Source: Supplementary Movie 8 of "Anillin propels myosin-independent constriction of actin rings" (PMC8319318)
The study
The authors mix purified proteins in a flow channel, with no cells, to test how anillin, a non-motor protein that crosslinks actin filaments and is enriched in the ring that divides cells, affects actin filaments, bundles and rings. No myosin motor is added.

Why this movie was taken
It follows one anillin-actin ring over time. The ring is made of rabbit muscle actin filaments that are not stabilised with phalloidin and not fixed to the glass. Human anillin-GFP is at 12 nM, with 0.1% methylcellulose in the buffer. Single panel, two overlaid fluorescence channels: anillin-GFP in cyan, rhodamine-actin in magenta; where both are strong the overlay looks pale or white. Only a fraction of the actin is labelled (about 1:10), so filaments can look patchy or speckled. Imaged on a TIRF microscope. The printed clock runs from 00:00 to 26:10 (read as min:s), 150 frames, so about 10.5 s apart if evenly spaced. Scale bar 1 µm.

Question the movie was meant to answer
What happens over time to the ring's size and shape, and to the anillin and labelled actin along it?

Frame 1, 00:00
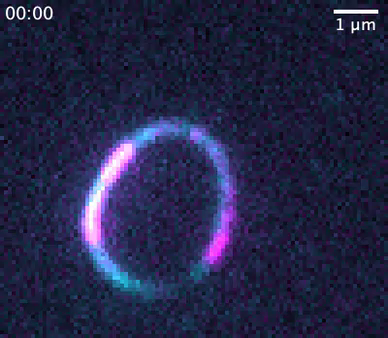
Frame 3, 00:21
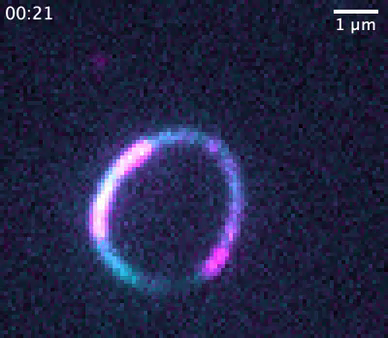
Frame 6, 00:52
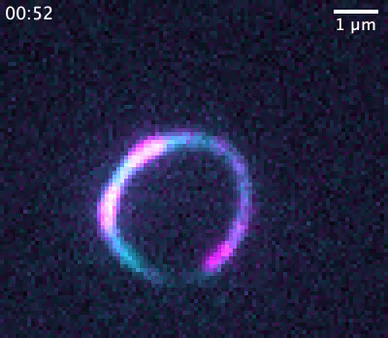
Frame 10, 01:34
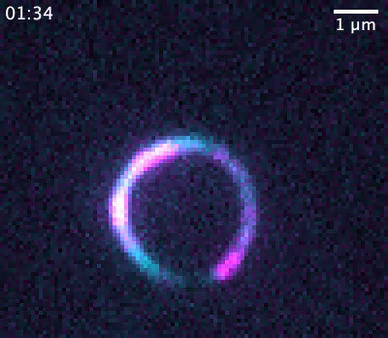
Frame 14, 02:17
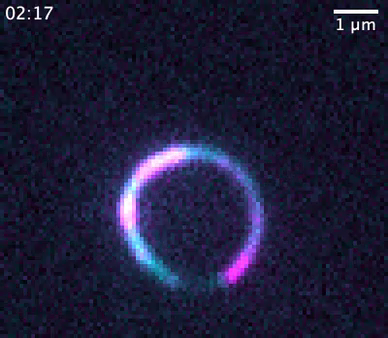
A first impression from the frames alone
Motor-free, cell-free ring loses over a third of its perimeter, slowing to a plateau. Frames: the anillin-actin loop goes from an oval of about 3.5 by 4 µm to a near-circle of about 2.45 µm. Its midline falls from about 10.4 to 8.0 µm by 05:47, 6.8 µm by 14:45 and 6.5 µm at the end. Average loss therefore drops from roughly 0.4 to 0.13 to 0.03 µm/min. Both axes shrink and stay small, so rounding alone cannot explain it, and a lasting tilt is unlikely. Known: constriction is usually credited to myosin, and none is present. Inference: a passive crosslinker, perhaps helped by subunit loss from unstabilised filaments, supplies the shortening. Only one ring is shown.

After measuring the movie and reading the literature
Actin ring shrinks and stalls without added motors
One ring of actin filaments linked by the protein anillin loses over a third of its length and then nearly stops with no motor protein added, which is the published main result of the paper this movie illustrates.

What is missing comes first. This is one ring in one movie. I found no ring without anillin, with a rigid crosslinker, in three dimensions or with motor activity blocked in the figures and passages read. The movie shows shortening; its cause rests on the paper's other experiments.

The shortening is real. The midline, traced in all 150 frames, falls from 10.5 to 8.1 µm by 05:47, 6.9 µm by 14:45 and 6.6 µm at the end, a 37% loss. Anillin and actin agree, and both widths shrink. The rate drops from 0.42 to 0.13 to 0.024 µm per minute, as the reader said. Brightness steps at frames 42 and 90 hardly move the perimeter.

Patchy labelling gives internal rulers. Between frames 6-20 and 86-120 the long bright stretch stays at 2.78 µm and the short one goes from 0.83 to 0.91 µm, while the gap between them closes from 2.46 to 0.29 µm. That gap holds 83-89% of the loss at five thresholds. A uniform shrinkage or projection would have shortened the rulers too. Three results go against a tidy story: in the first two minutes the gap explains under half of the loss; at the lowest threshold the patches merge and the test fails; and at the end the long stretch reads 2.54 µm and the gap 0.55 µm, at constant perimeter. Sliding is therefore the best reading for most of the movie, while unseen end loss cannot be apportioned.

No other movie opened follows a ring. Filament pairs and a linear bundle contract with anillin; no lasting bundles were seen without it.

The paper reports the finding as its title claim. Figure 4e plots this ring, about 10.4 to 6.5 µm with a time constant near 400 s; my fit gives 10.36, 6.52 µm and 394 s. Figure 4d shows the converging speckles. Of 26 non-stabilised rings, 18 constricted and 8 did not, and stabilised rings constricted less. The authors attribute slowing to friction and bending. A reviewer questioned purity; myosin-II was about 0.2% of the preparation, and sliding of filament pairs persisted with AMP-PNP. Motor-free contraction by depolymerising, passively linked filaments was modelled earlier (PMC1936222).

Little is left. The last 520 s, not plotted in Figure 4e, confirm the plateau, and this ring is an extreme case, 19% at 300 s against a median near 4%. The finding is sound and already published.

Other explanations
Tilt, coiling or focus change as the whole cause: about 3%. A uniform shrinkage or projection would shorten the long stretch with the ring (about 27% from frames 6-20 to 86-120); it changed by 0% at threshold 0.45. A partial tilt or shape change in the first 2 min is not excluded, and there is no 3D imaging.
Rounding alone: excluded, since the measured perimeter falls.
Display or bleaching artefact: under 2%, channels agree.
Filament end loss without sliding: about 7%. Bright stretches keep their length, but may be internal patches with unseen ends.
Trace myosin: about 5%. The authors report myosin-II as about 0.2% of the anillin preparation, a reviewer pressed the point, and the AMP-PNP test was on filament pairs, not rings. Sliding that always increases overlap and never occurs at full overlap argues against it.
Plateau from full overlap, friction or bending: not separable.

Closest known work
PMC8319318 (opened): the source paper; same ring, curve and explanation; nothing main is left as new. PMC1936222 (passages opened): theory that depolymerising filaments with end-tracking passive crosslinkers produce contractile stress; same motor-free principle, but a model, and end-tracking rather than diffusible links. PMC7811198 (search opening only): simulated FtsZ filaments sliding to maximise contact; bacterial. PMC8050101 (search opening only): actomyosin rings in vesicles; uses myosin. Left as new: only the unplotted last 520 s and the share of loss in one gap.

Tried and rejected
Tilt, rounding, focus steps, bleaching, repeated frames and channel bias as whole cause: rejected. Two-exponential decay fits slightly better (AIC gain about 30) but residuals stay correlated (lag-1 about 0.6), so no second process is claimed. Summed red light as actin loss: confounded. The earlier idea that the ring stalls because the gap has closed was dropped as a claim: the gap is near the optical limit when the ring stalls and later widens. Searches found no closer later work, within open papers only.

